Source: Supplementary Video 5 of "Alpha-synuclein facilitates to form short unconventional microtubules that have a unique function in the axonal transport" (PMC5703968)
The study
The authors examine how synuclein proteins interact with microtubules and whether they have a role in axonal transport, using cultured dorsal root ganglion (DRG) neurons, purified proteins and rat nerve.

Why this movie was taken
To compare particles in axons of living DRG neurons (apparently mouse, as the siRNAs target mouse sequences) without and with siRNAs against αSyn and γSyn. Three markers are used: mCherry-DIC1 (mChe-DIC1, a tagged dynein intermediate chain), VP26-mCherry (a tagged herpesvirus capsid protein used as a transport cargo) and LysoTracker (labels lysosomes). Signal is shown as white on black. The file is a series of clips with title cards, starting with mChe-DIC1 and ending with LysoTracker plus αSyn + γSyn siRNAs; the order in between is probably DIC1, VP26, LysoTracker. In the labelled last frame the axon runs horizontally and an arrow shows the soma lies to the left. Cells at 37 °C; playback 5×; scale bar 5 µm. Frame interval is not stated and no clock is seen in the frames supplied.

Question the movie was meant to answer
Does treatment with αSyn and γSyn siRNAs change the movement of each kind of particle along the axon, and if so, in which direction?

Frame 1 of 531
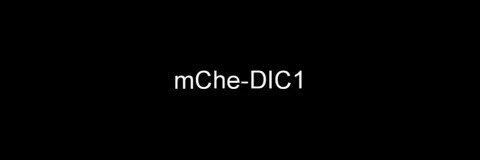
A DRG neuron sustains an axon far longer than its soma is wide, and it does so by hauling cargo along microtubules. From work in other axons, these microtubules lie mostly with plus ends pointing away from the soma, so kinesins generally carry cargo outward while cytoplasmic dynein, with dynactin, carries it back. Dynein must itself reach the distal axon, partly as a passenger on kinesin-driven transport, before it can work homeward. DIC1, an intermediate chain, helps link dynein's motor heavy chains to dynactin and cargo adaptors, so mCherry-DIC1 particles should report dynein complexes moving in either direction, whether driving or being carried. VP26-mCherry will follow a viral capsid cargo, and LysoTracker will follow acidic organelles, which commonly use both motor types.

The experiment asks whether αSyn and γSyn, which might act on the microtubule track or on motor recruitment, influence this traffic. Lowering both together probably guards against one synuclein compensating for the other. An effect in one direction only would point toward a particular motor or its delivery; an effect in both would suggest the track or general neuronal health.

No axon is visible yet: this frame only names mCherry-DIC1, with no siRNA listed, so it presumably introduces the untreated comparison, and the dynein particles' state is still unknown.

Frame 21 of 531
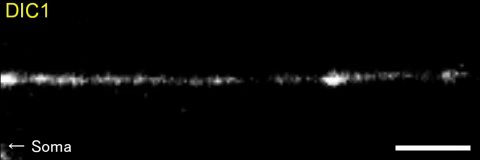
Dynein is spread along this axon unevenly, as expected if many complexes sit in groups on cargo and others are dispersed in the axoplasm. The first view of the axon, about 32 µm of it, shows mCherry-DIC1 in many small, partly merged clusters. Two stand out: one where the axon enters the field from the soma side and one roughly 22 µm farther out.

The outer cluster, over a micrometre long, is probably several cargoes paused together or a varicosity holding more axoplasm. A single large organelle carrying many dyneins could look similar. The dim stretch just somaward of it need not lack dynein, because high display contrast could hide a sparse or diffuse pool.

The label again names no siRNA, which supports this being the untreated comparison. One moment cannot tell moving complexes from stationary ones. Clusters shifting toward the soma would fit dynein-driven transport; shifts away would fit dynein being delivered outward, probably by kinesin.

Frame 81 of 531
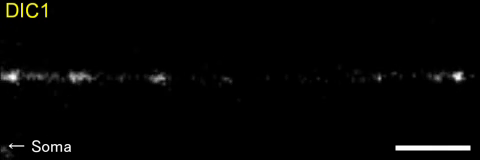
Dynein is being carried both ways along this axon, while one group stays anchored. The mCherry-DIC1 cluster about 22 µm out splits almost at once, so it held separate cargoes rather than filling a varicosity. One part runs about 4 µm toward the soma, pauses near 18 µm, then resumes to about 11 µm; a dimmer part moves a few micrometres outward. Homeward runs like this fit dynein at work.

Two other clusters start near the soma-side edge and run outward, each probably 25 µm or more, one after a pause near 10.5 µm. That fits kinesin delivering dynein distally. One meets the paused homeward cluster near 18 µm and both directions then continue, although identities could be exchanged while they overlap.

About 30 µm along, one cluster stays within about 1 µm throughout, so dynein there is probably docked, paused or held between opposing motors. An outward runner passes it, so it does not block the track.

The middle of the axon ends up sparse and dim. Departing clusters contribute, but so may bleaching of mCherry, so it need not mean a loss of dynein.

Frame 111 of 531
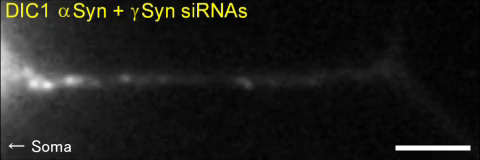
In this neuron, treated with αSyn and γSyn siRNAs, dynein is still present well out along the axon, so whatever synuclein loss was achieved has not kept it out. This is a different cell, seen close to what appears to be its soma, where much of the mCherry-DIC1 signal lies. Several clusters sit within the first 5 µm or so of axon, with others about 8 and 16 µm out. A faint continuous signal follows the axon to a bend or branch point near 26 µm, probably dispersed dynein in the axoplasm; gentler display contrast may be why it shows here and not in the untreated axon.

The proximal crowding could be dynein leaving its site of synthesis, cargo returning home, or stalled particles. It is not yet evidence of a transport defect, because the untreated view did not include the soma and one moment shows no movement. A directional effect would appear as fewer or shorter runs one way.

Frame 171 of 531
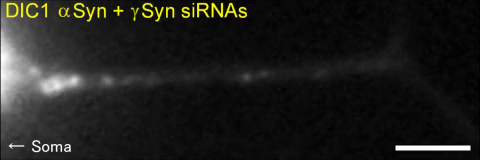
Dynein in this siRNA-treated axon mostly stays put, and what moves goes back and forth over a few micrometres. The three large mCherry-DIC1 clusters nearest the soma persist, shifting outward by less than 1 µm. The axon bends slightly over the same period and a faint cluster 21 µm out shifts similarly by about 0.4 µm, so this may not be transport.

The group about 16 to 17 µm out wavers, then sends one member about 2 µm toward the soma; it returns, rejoins the group, and the group parts again at the end. A cluster 8.5 µm out slides about 2 µm homeward, goes back out and probably turns homeward again. A fainter one drifts outward from 11 to 13 µm, then apparently returns about 3 µm. These reversals suggest that motors of both directions still engage, so cargo is probably caught between them or tethered rather than motorless.

No run approaches the 11 to 25 µm journeys seen both ways in the untreated axon. That would fit impaired transport after synuclein knockdown, but cargo near a soma may pause more anyway, and quick or dim particles could be missed. One axon per condition cannot establish an effect.

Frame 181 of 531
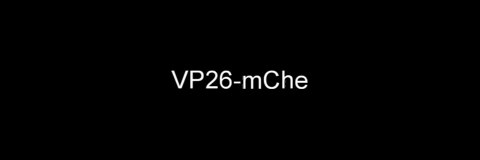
The comparison now turns from the transport motor to a cargo, with VP26-mCherry and no siRNA named, so an untreated axon probably follows. No neuron is visible on this card, and the limited movement of dynein in the siRNA-treated axon remains a single-cell observation.

VP26 is a small protein on the outside of the herpes simplex capsid. In other work it bound dynein light chains, which could let it ride toward the soma, although capsids lacking VP26 can still travel that way because other viral proteins also recruit motors. Whether the tag marks assembled capsids or VP26 alone is not stated here, and this affects which motors it can engage.

VP26 should help interpret the DIC1 clips, because DIC1 can be either working motor or passenger. If synuclein knockdown reduces mainly homeward VP26 runs, dynein's activity or supply would be implicated; losses both ways would suggest the microtubule track or cell health.

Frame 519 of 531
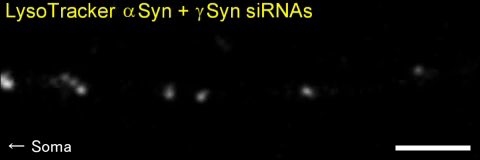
Synuclein-siRNA-treated axons carry cargo only short distances, whereas untreated axons move the same cargoes far. In the untreated axon, several VP26-mCherry particles run 10 µm or more homeward with pauses, the largest apparently passing through a swelling about 24 µm out. Others run outward, one about 10 µm, while one stays fixed. In the treated axon, VP26 clusters line the stretch from the soma and mostly shift by about 1 µm or less; fainter outer ones wander roughly 2 µm.

Acidic organelles behave similarly. LysoTracker, a weak base trapped at low pH, marks what are probably lysosomes, late endosomes or autolysosomes. Untreated, nearly all travel homeward, some over 15 µm, past one stationary organelle. Treated, one creeps about 3 µm homeward and the rest move about 2 µm or less. They still hold a proton gradient, so lost acidity is not why they stall. By the end several lie almost end to end 3.5 to 5.5 µm out, perhaps at a shared pause site or as one elongated organelle.

Losing VP26 runs both ways fits damage to the track, several motors, or cell health; failed outward delivery of dynein could also starve homeward transport. The LysoTracker pair tests mainly homeward travel. The treated VP26 view lies beside the soma, but the treated LysoTracker view does not visibly include one, so proximity alone is a weak explanation.

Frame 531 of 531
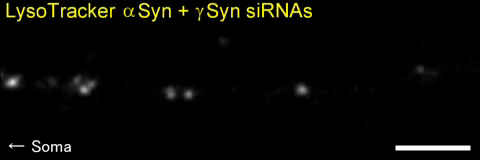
Lysosome-related organelles in this siRNA-treated axon still move in both directions, but only over short distances. One about 13.5 µm out stays nearly still, then slides about 1 µm toward the soma and stops about 1 µm short of its neighbour, which only briefly stretches toward it. That pause-run-pause pattern fits a brief dynein-driven run, so some homeward transport probably remains after knockdown. It could have stopped because dynein disengaged, kinesin pulled back or the neighbour's site tethers cargo.

Nearer the soma, the chain I described as possibly one elongated organelle resolves into two spots flanking its outer member, with dimmer ones left behind. This favours separate organelles, though a folding tubule remains possible. At least one advances about 1 µm outward and passes the outer member, probably by kinesin, while the outer member barely moves, suggesting that a tethered or paused organelle does not block the track.

The other organelles shift about 0.5 µm or less. No long run appears either way, in contrast to the homeward runs of the untreated LysoTracker axon. Motors can therefore still start moving cargo here but do not sustain it in this sample, which fits a loss of persistent runs better than a complete loss of motor activity.

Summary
DRG axons move cargo along microtubules. In other neurons, kinesins mostly carry it outward and dynein carries it back to the soma, so dynein itself must also be supplied to the distal axon (PMC4893161). Elapsed times cannot be given, because no clock or frame interval is available, but the six clips have the same number of frames.

In the untreated axon (frames 21–80), mCherry-DIC1 clusters travelled both ways: two ran outward probably 25 µm or more, one went about 11 µm homeward with a long pause, and another stayed anchored about 30 µm out. In a different neuron given αSyn and γSyn siRNAs (frames 111–170), clusters near the soma shifted by less than 1 µm and others went back and forth over 2 to 3 µm.

Untreated VP26 particles (frames 201–260) ran 10 µm or more, homeward and outward. Treated VP26 clusters (frames 291–350) mostly shifted by about 1 µm or less. Untreated acidic organelles (frames 381–440) nearly all travelled homeward, some over 15 µm. Treated ones (frames 471–530) made short moves both ways, apart from one that crept about 3.5 µm homeward. Opposing motors, tethering or pausing could each explain such restricted motion.

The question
Yes, within these examples: all three kinds of particle lose their long runs after siRNA treatment. For DIC1 and VP26 the loss is in both directions. For LysoTracker it is chiefly homeward, because the untreated organelles hardly moved outward. The movie therefore does not single out one direction or motor. Damage to the track or to general health would fit, and so would failed outward delivery of dynein that then starves homeward transport. Short reversals persist, so motor activity is not wholly lost. The treated DIC1 and VP26 views lie beside the soma while their controls do not, but the treated LysoTracker view shows the same loss without a soma visible. One axon per condition cannot establish an effect, and knockdown itself is not shown.

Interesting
First, DIC1 clusters gather in the first 5 µm of the treated axon, and VP26 clusters also crowd near the soma. This could mean a hold-up in export, or simply normal abundance near the soma. I am confident of the clusters but have low confidence in a defect of export. Photobleaching a proximal stretch in treated and control axons, then measuring which side refills it, would test this.

Second, a member of the treated DIC1 group 16 to 17 µm out leaves about 2 µm homeward and returns, and the group later parts again. Opposing motors or an elastic tether could do this. Confidence is good for the motion, low for the cause. Fast two-colour imaging with a kinesin or organelle marker, with and without acute dynein inhibition, could separate them.

Third, a treated LysoTracker organelle runs homeward and stops about 1 µm short of a neighbour (frames 519–530). The stop may mark a local docking site or be chance. I am fairly sure of the run, unsure of the site. Mapping many stops against microtubule ends, mitochondria and ER would show whether they recur there.

